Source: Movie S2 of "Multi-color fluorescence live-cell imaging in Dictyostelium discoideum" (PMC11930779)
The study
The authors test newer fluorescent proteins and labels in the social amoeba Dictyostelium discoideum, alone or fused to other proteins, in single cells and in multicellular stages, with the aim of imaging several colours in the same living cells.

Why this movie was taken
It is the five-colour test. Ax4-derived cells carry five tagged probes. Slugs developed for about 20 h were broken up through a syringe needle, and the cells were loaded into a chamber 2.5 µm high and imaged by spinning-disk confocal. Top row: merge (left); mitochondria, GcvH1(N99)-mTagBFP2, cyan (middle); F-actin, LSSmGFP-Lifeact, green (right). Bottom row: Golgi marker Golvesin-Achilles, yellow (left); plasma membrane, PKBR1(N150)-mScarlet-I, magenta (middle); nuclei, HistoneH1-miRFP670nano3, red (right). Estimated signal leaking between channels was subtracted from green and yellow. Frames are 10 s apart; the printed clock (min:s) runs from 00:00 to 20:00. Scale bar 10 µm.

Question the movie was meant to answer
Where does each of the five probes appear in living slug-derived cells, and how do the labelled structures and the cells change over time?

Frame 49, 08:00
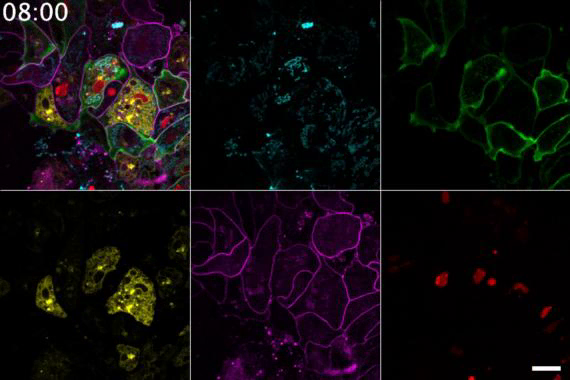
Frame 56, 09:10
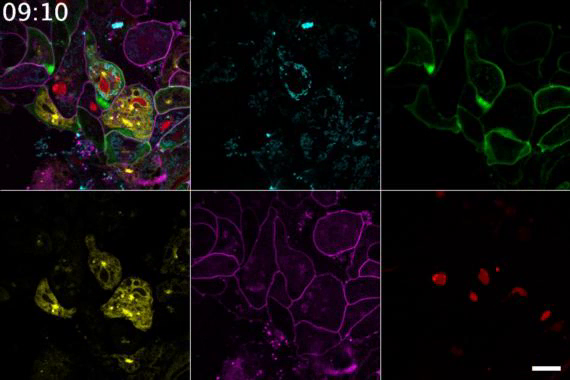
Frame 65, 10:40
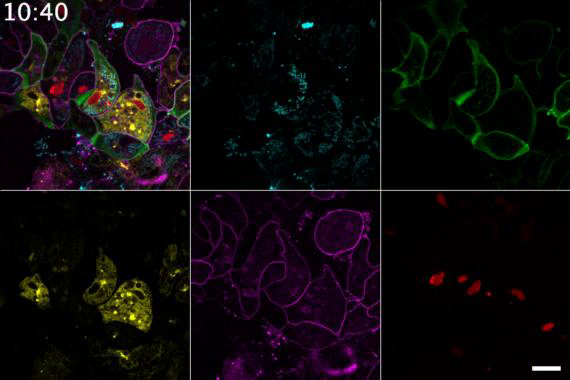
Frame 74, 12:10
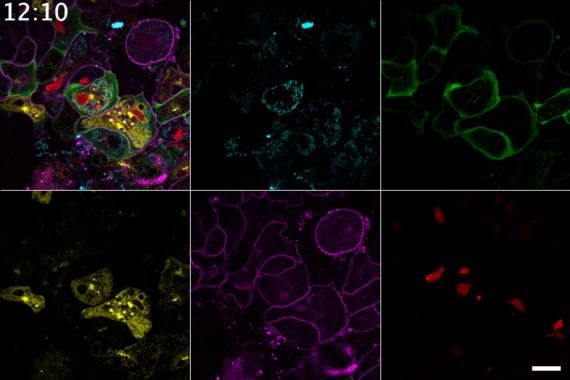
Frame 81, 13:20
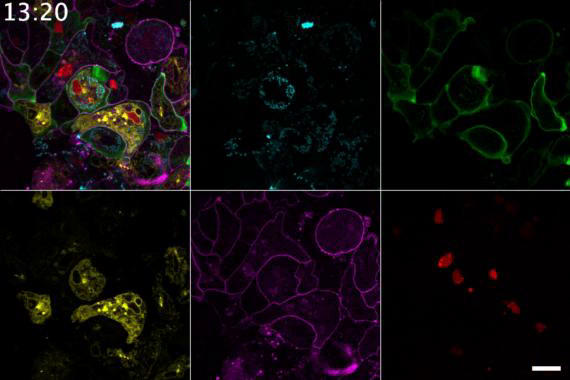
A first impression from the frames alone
Two unlike cells orbit each other, the Lifeact-poor one staying just ahead of or cupped by the other's cap. The common turning was noted only from 18:10, but the pair seems to orbit from about 08:00. The Lifeact-poor nucleus lies to the right of its partner, then below-left, left, above, right, below, left-above, above and right again, keeping pace with the cap. Contact lasts about 12 min and the rank order does not visibly swap. This resembles a minimal vortex. Rotating groups are known in Dictyostelium, but a rotation organised by one actin-rich chaser and one actin-poor partner would be informative about how few cells are needed. Pushing, contact following and local signalling remain possible.

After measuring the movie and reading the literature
Two slug cells circle each other twice
In one movie, one pair of neighbouring slime-mould cells squeezed into a thin chamber turns round each other two full times in twelve minutes, with the actin-rich edge of one usually just behind the other, while cells nearby drift more slowly in the same direction.

What the claim cannot have: the pair never separates, no cell is ablated, no adhesion mutant is filmed, and no other movie is long enough to show a repeat. The one available test of who leads, the delay between partner and cap, came out unresolved. Everything below rests on one pair in one movie.

What is seen: the Lifeact-capped cell (A) and its Lifeact-dim neighbour (B) turn clockwise round each other for 12 minutes. The line between their nuclei turns 725 degrees, about 60 degrees per minute, with 3 of 72 steps backward. They touch in all 18 frames inspected. The orbit is real.

The cap usually sits just behind B in the direction of turning. Hand-seeded, this holds in 73 of 73 frames. Without seeds it holds in 54 of 73; the mean actin profile peaks 30-40 degrees behind B, more strongly than in any of 58 time-shifted controls. The seed-free count is sensitive: 36 to 72 of 73 depending on the centre and radius chosen. Between frames 96 and 110 the hand-seeded cap lay beyond the 24-pixel radius, which accounts for many misses at that setting, though A also has a second bright protrusion then. I keep the order as likely, not as proven frame by frame.

Several measurements speak against a self-contained two-cell vortex. Both tracked neighbours also turn, by 84 and 171 degrees; clockwise flow reaches 60 pixels later on, and a weak clockwise flow was present before the orbit began. A group swirl may therefore start or carry the pair, although the pair turns far more than its neighbours. "Actin-poor" is not established: probe brightness varies between cells, so B's own front may be invisible.

The preferred cause, contact following bent into a loop by crowding in a 2.5 um chamber, is inferred (about 50%). It fits the follow-like approach in frames 30-43 and known TgrB1-dependent tail-following in Dictyostelium (PMC7213982). Rotating cell pairs are already known from modelling and the work it cites (PMC5161303), and clockwise rotating Dictyostelium populations are reported (PMC13710842). Handedness from one event means little.

The source paper's Fig. 10B shows 70 seconds of this pair, but the text read mentions only moving nuclei and mitochondria. Supplements were not available and Fujimori 2019 could not be opened. What remains new is a quantified, single two-turn orbit with the actin front's position: a new case of a known kind, of moderate interest.

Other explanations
1) A group swirl carries the pair (about 25%). For: clockwise flow to 60 px later, weak clockwise flow already in frames 21-41, 2 of 2 tracked neighbours turn. Against: neighbours turn 84 and 171 deg against the pair's 725, and flow peaks near the pair (8-27 px).
2) A's cap circulates by itself and pushes B (about 15%). For: the cap goes round about three times as far as the small red body (weak marker); the lag does not exclude it. Against: hand-seeded lag leans to B first, unresolved.
3) Attempted engulfment of B (about 5%). For: A cups B in about frames 91-103. Against: no closure by the end, B's nucleus and outline persist.
4) Single-cell clockwise chirality sets the handedness (compatible add-on). For: reported for Dictyostelium (PMC13710842). Against: one event; viewing side unknown.
5) Tracking or display artefact (under 2%): visible in raw frames.

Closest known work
Nearest opened: PMC7213982 (passages): contact following in chemotaxis-deficient KI Dictyostelium, contacts over 300 s, needs TgrB1. Same: a cell keeps to its neighbour's tail. Differs: single files and bands of non-slug cells; no two-cell orbit in the passages read. Left as new: one pair of slug-derived cells making two full turns with the actin cap's position recorded.
PMC5161303 (passages): model of colliding cells; some parameters give persistently rotating pairs, and it cites rotational movement of cell pairs. So two-cell rotation as such is known; not Dictyostelium.
PMC13710842 (passages): KI cells form clockwise centimetre spirals with a rotating core; differs in scale and mechanism.
PMC6478855 (passages): cites rotational movement in slugs, tissue scale.
PMC9943890 (one passage): epithelial colony rotation.
Fujimori et al. 2019, cited by the source for the chamber, not opened (a guessed id failed); it may contain this behaviour.

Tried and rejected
Two automatic cap finders jumped or stuck to a neighbour and were discarded. Automatic tracking of the small red body failed. The earlier claim that B leads the cap by 20 s is withdrawn: unresolved on bootstrap, other centres and the seed-free version. The claim that the cap outruns A's organelles is reduced to a hint. 'Actin-poor partner' is dropped because probe expression varies. 'Minimal vortex' is not kept, since neighbours turn and weak flow came first. Ten literature searches returned no matching two-cell Dictyostelium orbit; the index is limited.

